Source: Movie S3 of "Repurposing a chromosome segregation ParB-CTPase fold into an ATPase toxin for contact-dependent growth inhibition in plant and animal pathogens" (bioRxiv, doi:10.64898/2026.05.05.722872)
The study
The authors examine ToxB, a ParB-like domain found at the C-terminal end of a CdiA protein of contact-dependent inhibition systems, and ask what it does when made inside bacterial cells. Unless stated otherwise, the version used is from Erwinia amylovora.

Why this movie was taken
It follows the chromosome in live cells while ToxB is made. The cells are Escherichia coli MG1655 with a chromosomal hupA-gfp fusion (HU-GFP, green, a nucleoid-associated protein that marks the nucleoid) and toxB on plasmid pBAD33, switched on by arabinose. One panel shows phase contrast (grey) with GFP overlaid. The printed clock reads 00:25 h in the first usable frame and 04:10 h in the last; 46 frames, which fits one every 5 min. Whether clock zero is the moment of arabinose addition is not stated, nor whether this was a flow cell or agarose pad. The scale bar is unlabelled in the movie; it is 2 µm in the related figure.

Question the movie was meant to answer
What happens to the nucleoid and to the cell over time while ToxB is produced?

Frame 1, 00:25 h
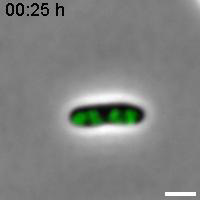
This *E. coli* cell is late in a normal-looking division cycle, with its chromosomes already copied and parted. HU-GFP, riding on the DNA, fills two nucleoids, one in each cell half, and each is split into two lobes. In fast-growing *E. coli*, such lobes usually mean that a new round of replication has begun before division, so sister arms are already separating. A DNA-poor gap lies at midcell, where the envelope dips slightly on one side, probably the start of septation. The cell is about 4.7 µm long if the bar is 2 µm, as expected for a rod near division, and its dense, phase-dark cytoplasm argues for an intact envelope.

Normally, replication, segregation and division are coupled: FtsZ assembles in the gap because nucleoid occlusion (SlmA) and the Min system block it over DNA and at the poles. HU bends and helps compact DNA, so its GFP reports where the chromosome is and, less directly, how much there is.

The experiment adds ToxB from pBAD33 under arabinose control. The ParB fold is a nucleotide-binding module: classical ParBs use CTP to clamp around DNA, while relatives bind ATP or GTP and some carry domains with other activities (PMC12704722). The fold alone therefore does not tell us whether ToxB acts on DNA, on nucleotides or on something else. A direct attack on the chromosome should show first in the nucleoid, whereas a metabolic one could slow growth and reshape the nucleoid indirectly. Nothing here yet shows an effect of ToxB.

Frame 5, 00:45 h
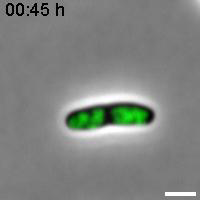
The cell keeps growing but has not divided: it lengthens by nearly a fifth in 20 min, to about 5.7 µm, while the midcell dip barely deepens. Envelope synthesis is therefore still running. Septation is slow or stalled, though a delay this short could still fall within a normal cycle.

The two nucleoids remain apart, with a clear DNA-free gap at midcell, so DNA lying across the division site does not explain the lack of a cut. Both have grown with the cell. In one half, the two HU-GFP lobes blend into a single, broader mass over the last 5–10 min, while the other half stays lobed. Ongoing replication or ordinary nucleoid movement could do this, as could early loosening of chromosome folding by ToxB, so the cause is open. HU-GFP also brightens, most in the blended nucleoid, which may mean more HU or DNA, but a focus change could contribute. The chromosome shows no sign of loss, and the dense cytoplasm still argues against lysis.

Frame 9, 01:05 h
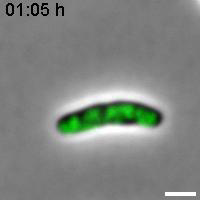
Growth and division are now coming apart: the cell adds about another fifth to its length in 20 min, reaching roughly 6.8 µm, yet no septum closes. The rod bends, and the shallow midcell dip stays faint without deepening, so constriction is not advancing there. SulA made during an SOS response could be blocking FtsZ assembly, but the movie does not report SulA or FtsZ, and a slow division remains possible.

The chromosomes keep spreading with the cell. The nucleoid that had blended into one mass separates again into two lobes by 01:00–01:05, leaving a DNA-poor pocket on the cell's concave side; that weakens the earlier idea of lasting loosening and fits continued segregation of sister arms. The midcell gap stays clear until 01:00, then narrows and partly fills with weak HU-GFP at 01:05. DNA may be moving into the division site, where it could hinder FtsZ, but it arrives after the delay began, so it is unlikely to be the first cause. DNA loss is still not evident.

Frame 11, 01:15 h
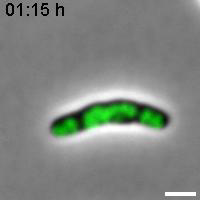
The chromosome keeps segregating while the cell fails to divide, and the DNA now settles into a pattern that no longer matches the original division plane. Within each cell half, the sister lobes part: DNA-poor gaps open near the quarter positions by 01:10 and are clear at 01:15, leaving a compact nucleoid toward each pole. The two inner lobes, which belong to different halves, meet at midcell, closing the gap and forming one long HU-GFP mass. They may only abut or overlap below optical resolution rather than being physically linked.

DNA at midcell could now reinforce the block through SlmA, though the delay came first. In filaments with division blocked alone, nucleoids usually stay evenly spaced, so lasting fusion would hint at disturbed chromosome organisation. One inner lobe brightens, possibly as DNA or HU redistributes or shifts focus.

Growth continues unslowed, to nearly 8 µm, and the faint midcell dip does not deepen.

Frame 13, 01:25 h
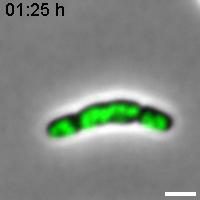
The cell is now constricting at its quarter positions, while midcell stays unfinished. Over 10 min the envelope narrows beside both DNA-poor gaps from about 1.15 to 0.95 µm, a true narrowing and not just widening around the DNA between them. The notch is clearest next to the nucleoid nearer the more sharply bent end, where both sides dip. These are the places where the two halves, had they separated, would each have divided next, so the cell seems to have moved to the next round of division with the first left incomplete. This fits nucleoid occlusion, with FtsZ probably assembling where DNA is scarce, and it weakens my earlier suggestion of a complete SulA block. Phase contrast cannot show whether either site seals the cytoplasm.

The two inner nucleoids remain joined or abutting over the shallow midcell dip, so the contact has lasted at least 10 min. Completed division at both notches would give two short end cells and a long central one holding both inner nucleoids. HU-GFP brightens generally by 01:25, so DNA loss is still not evident, although focus may contribute. Growth continues, to about 8.3 µm.

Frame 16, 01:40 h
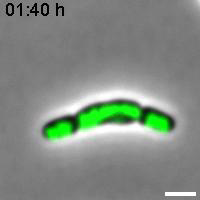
The quarter constrictions deepen while growth slows. Both waists tighten from about 0.95 to 0.85 µm, each over a clear DNA-poor band, so division machinery is still working at these sites. No daughter separates, and phase contrast cannot tell an open waist from a sealed one. The cell lengthens by only about 5% in 15 min, to roughly 8.7 µm, whereas it earlier gained a fifth every 20 min. The centre and both ends each gain about 5–6%, so the slowdown affects the whole envelope and not one zone. A general brake on biosynthesis would do this.

HU-GFP fills each end nucleoid as a sharper-edged block, with DNA-poor cytoplasm around it. The central mass stays away from the concave side, where a pocket keeps only weak signal. At 01:35 a cleft partly divides this mass, but it closes by 01:40, so the inner chromosomes still do not part. Compaction could follow from ToxB acting on DNA, or from reduced transcription or translation, which also changes nucleoid packing. The jump in brightness at 01:40 comes with a sharper focus and saturates the display, which hides internal lobes, so compaction remains tentative. DNA loss is not evident.

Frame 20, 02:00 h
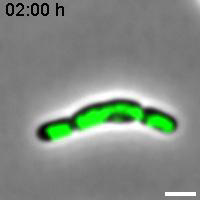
The cell is still building envelope, but slowly: it lengthens by about 4% to roughly 9.1 µm by 01:55, and the further step to 9.35 µm at 02:00 comes with a focus change. Growth is therefore running down toward arrest. Both quarter constrictions persist and tighten slightly, and the linked daughters do not come apart, so septation has either stalled or run on to a stage where only cell separation is missing.

The nucleoids do not follow the remaining growth clearly. At 02:00 HU-GFP leaves a dense cap at the less sharply bent pole, but the whole HU-GFP pattern shifts about 0.2 µm toward the other end in the same frame, carrying the opposite end nucleoid closer to its pole. Most of this apparent cap is thus misalignment between GFP and phase, and a real retreat of DNA is not yet established.

Within the central HU-GFP mass a faint cleft at 01:50 fades again. The inner chromosomes thus repeatedly begin to look separate without parting. Bright HU-GFP bodies and dark cytoplasm show neither wholesale DNA loss nor lysis.

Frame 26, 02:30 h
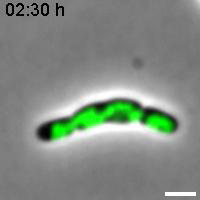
The cell has practically stopped elongating, holding at about 9.4 µm for 30 min, while its chromosomes keep rearranging. From 02:10, HU-GFP spans the quarter-site constriction at the less sharply bent end and stays there, joining the end nucleoid to the central mass. This waist, which no longer narrows, is therefore probably still open, or a septum is closing on DNA. Blurred or saturated HU-GFP could exaggerate the bridge. The other quarter gap remains DNA-poor and notched, so the two sites may have reached different stages.

The bridged end nucleoid withdraws about 0.2 µm further from its pole after 02:00, without polar growth. The opposite end nucleoid keeps its distance from its pole over the same time, so this part of the retreat is real. In other work, broken *E. coli* chromosomes gather first at the quarter positions and then at midcell, or beside a forming septum, with RecN and RecA (PMC12462666); drugs that halt transcription or translation also shrink nucleoids within minutes (PMC4488752). Either could act here.

From 02:15 a lasting cleft indents the central mass on its convex side, yet its halves stay joined. Dense cytoplasm argues against lysis.

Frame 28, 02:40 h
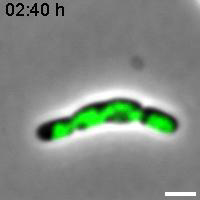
The cell is now nearly static: its envelope neither lengthens nor constricts further over these 10 min, holding at about 9.4 µm, so the growth arrest has lasted about 40 min. The DNA layout also persists, with a joined central mass, its convex-side cleft and a DNA-free polar cap. Such stability suggests that replication-driven segregation has stalled along with growth, though HU-GFP cannot report replication directly.

The only drift is slight. HU-GFP in the two end nucleoids draws in a little from the surrounding cytoplasm, and the bridge through the quarter-site constriction becomes thinner and weaker without breaking. Slow compaction, modest DNA loss or GFP bleaching could each do this, so it does not yet show that ToxB degrades DNA. The cytoplasm stays phase-dark, which fits a cell that has stopped growing but has not lysed.

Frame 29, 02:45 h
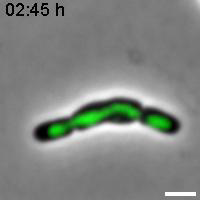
All the nucleoids lose HU-GFP signal together, by about 40–50% within one 5-min step, yet they keep their arrangement. Focus changes in the same frame, softening the cell edge and pushing both apparent poles out together, so neither this drop nor the jump in apparent length to 9.7 µm is evidence of biology: the cell had been static for 40 min and a 4% gain at both poles at once is not growth. DNA loss is thus not shown here.

With the signal no longer saturated, the chromosomes prove thinner than they seemed. The inner DNA forms one continuous curved strand, bordered by DNA-poor cytoplasm on both sides, and the end nucleoids are compact ovals with DNA-free cytoplasm around them. The margin seen at the sharply bent pole owes something to the HU-GFP pattern shifting back by about 0.2 µm. The convex-side cleft I described now looks more like a bend in this strand. A thin bridge still crosses the quarter-site constriction at the less bent end, so DNA probably does span it, while the opposite gap stays DNA-poor. The narrow, smooth-edged bodies support nucleoid compaction more firmly than the saturated frames could. The daughters stay linked, and the cytoplasm remains dense.

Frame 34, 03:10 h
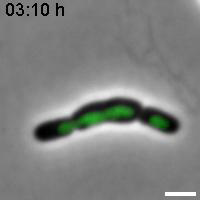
The chromosomes make one clear retreat and then hold still while HU-GFP fades. By 02:50 the DNA at the less bent end has slid about 0.4 µm toward its constriction, enlarging the DNA-free polar cap to about 1.5 µm, and the inner strand has withdrawn from the opposite constriction. Both moves happen within one 5-min step, before most of the fading, and the opposite end nucleoid does not retreat from its pole, so neither dimming nor misalignment explains them. Further compaction fits, and detachment of DNA from the envelope is a guess that would suit such a quick move.

From 02:50 the signal falls at a fairly even rate in all compartments, to roughly 40–55% by 03:10, while the nucleoids keep their positions and outlines. Chromosome degradation could do this, but so could bleaching, or HU-GFP turnover without replacement in a cell that no longer makes protein; the common pace in every nucleoid suits the latter two at least as well. HU-GFP freed from lost DNA should spread through the cytoplasm, yet no such rise is visible, perhaps because it is too dilute. The cell neither elongates nor constricts further, a weak bridge still crosses one constriction, and the phase-dark cytoplasm argues against lysis.

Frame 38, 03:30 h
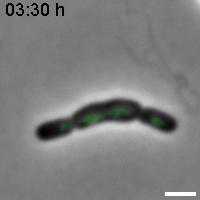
The cell now begins to lose its contents or density as its nucleoid signal runs out. From about 03:20 the cytoplasm turns greyer in the centre and both end compartments together, the halo weakens, and both poles draw in, shortening the cell by about 3%. Together these suggest falling dry mass and turgor, probably through a leaking envelope, though a focus change could add to the paling. A leak is plausible in this system: in the study's other recordings, ToxB-producing chains pale and lose a cytoplasmic fluorescent protein, abruptly and often link by link. Here the change is slower and nearly simultaneous, which would suit compartments that still share cytoplasm or fail at the same time. The cell keeps its shape, and its DNA-free polar cap stays dark, so there is no abrupt lysis.

HU-GFP keeps falling at a roughly even rate, leaving faint patches by 03:30. The nucleoid beside the constriction at the less bent end nearly disappears first, along with its bridge, but it was already the dimmest, so a common decline would erase it first. The fading therefore does not single out DNA degradation over bleaching, HU-GFP turnover or escape of HU-GFP through the envelope. Such escape would also explain why no diffuse signal builds up.

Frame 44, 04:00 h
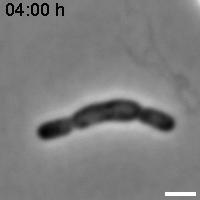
The cell loses its last visible HU-GFP by 03:40, after which it looks like an inert, slowly emptying body. The nucleoid signal fades to faint traces at 03:35 and does not return, so any remaining HU-GFP lies below the display threshold. Chromosome degradation fits, but loss, proteolysis or bleaching of HU-GFP would look the same.

Phase contrast adds a caution. Pale zones persist where the nucleoids last lay, in the central part and both end compartments, while the cell edges and polar caps stay dark. Nucleoids normally have a lower refractive index than the surrounding cytoplasm because proteins and ribosomes are depleted from them (PMC11205073), so some DNA may remain without detectable HU-GFP. Alternatively, the DNA is gone and a stiffened cytoplasm fails to fill the space.

All three compartments pale at a similar pace until about 03:55, both poles retract slightly, shortening the cell by another 2–3%, and the halo weakens, consistent with continued loss of turgor or dry mass. The compartments stay linked at both constrictions, and no bulge or burst appears. This is loss of density without explosive lysis.

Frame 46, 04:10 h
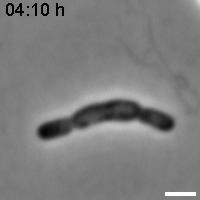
The cell stays inert through the end of the movie: over these 10 min it neither elongates, separates its linked compartments nor regains HU-GFP. Its poles hardly move and its cytoplasm hardly pales further, so any leakage has stopped or become too slow to see.

The pale zones left where the nucleoids lay also keep their shape, and the polar caps stay dark. A fluid, DNA-free cytoplasm should mix and even these out, so either undetected DNA still excludes ribosomes or the cytoplasm has set.

Across the movie, midcell division falters first, constrictions form at the quarter sites without releasing daughters, then growth stops, the chromosomes draw inward, HU-GFP fades and the cell loses density. This order fits a toxin acting inside the cell, with envelope failure as a late consequence, but it does not say whether DNA is the target. Growth slows before any sure change in the nucleoid, so a metabolic arrest with secondary compaction is as good a reading as DNA damage. A DNA stain, an SOS reporter and a cell without ToxB would be needed to separate DNA loss from HU-GFP loss, bleaching or general shutdown.

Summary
In growing *E. coli*, chromosome segregation clears DNA from the division site so that FtsZ can build a septum there. At 00:25 this cell has two well-parted, lobed nucleoids and a shallow midcell dip. It then grows from about 4.7 to 8.3 µm by 01:25 without dividing. Sister lobes part at the quarter positions by 01:15 while the inner nucleoids meet at midcell. Both quarter sites then constrict, from about 1.15 to 0.85 µm by 01:40, but no daughter separates, leaving three linked compartments. Growth slows after 01:30 and stops near 9.4 µm by about 02:00. The DNA draws inward after 02:00 and again, in one step, by 02:50, leaving one pole DNA-free. HU-GFP drops at 02:45 with a focus shift, then fades at a fairly even rate in all compartments until none is visible by 03:40. From about 03:20 all compartments pale and the poles retract slightly, probably as dry mass and turgor fall. By 04:10 the cell is inert but unburst. A toxin acting inside the cell, with compaction and envelope failure downstream, would explain this order; whether it acts on DNA is not shown.

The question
While ToxB is made, this cell becomes a short chain of linked compartments, stops growing, compacts its nucleoids, and loses detectable HU-GFP and then density without explosive lysis. The movie answers the question partly. Failed separation and growth arrest are clear (01:25, 02:30), as are nucleoid retreat (02:30, 03:10) and HU-GFP disappearance (absent at 04:10). The study's supplement reports chaining, DAPI-stained nucleoid compaction and late propidium iodide entry with ToxB, and its other movies show chains whose links lose contents, so these steps are likely typical. Chromosome degradation is possible but not supported over the alternatives: the fading does not accelerate, every nucleoid fades at a similar pace, and bleaching, HU-GFP turnover or leakage would look the same. One cell, without a ToxB-free control in this movie and with an uncertain induction time, cannot show how ToxB causes these changes.

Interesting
1. The cell leaves midcell unfinished and constricts at both quarter positions from 01:25, yet the daughters stay linked. Division proteins were probably active, which argues against a complete SulA block and points to a late failure, in closing septa or in splitting them. In the study's other movie, links of a chain lose a cytoplasmic marker one at a time, so many such septa seal; here one waist still holds an HU-GFP bridge. I am sure of the constrictions, not of closure. Photobleaching a cytoplasmic marker in one compartment would test closure, and FtsZ imaging with an SOS reporter would test the division block.

2. The DNA leaves one pole and shifts toward a constriction (after 02:00, then sharply by 02:50). This could be RecN- and RecA-dependent gathering of broken chromosomes, or compaction after transcription or translation fails. The retreat is clear, although about 0.2 µm of the cap first seen at 02:00 is misalignment; its cause is a guess. Tagged loci, a *recN* mutant, and rifampicin or chloramphenicol controls would separate these.

3. Pale zones keep the former nucleoid outlines after HU-GFP vanishes (03:40–04:10). Residual DNA may still exclude ribosomes, or a stiffened cytoplasm may fail to fill the space. I am moderately sure of the pattern. DNA staining with labelled ribosomes would test the first, and tracking of cytoplasmic particles the second.

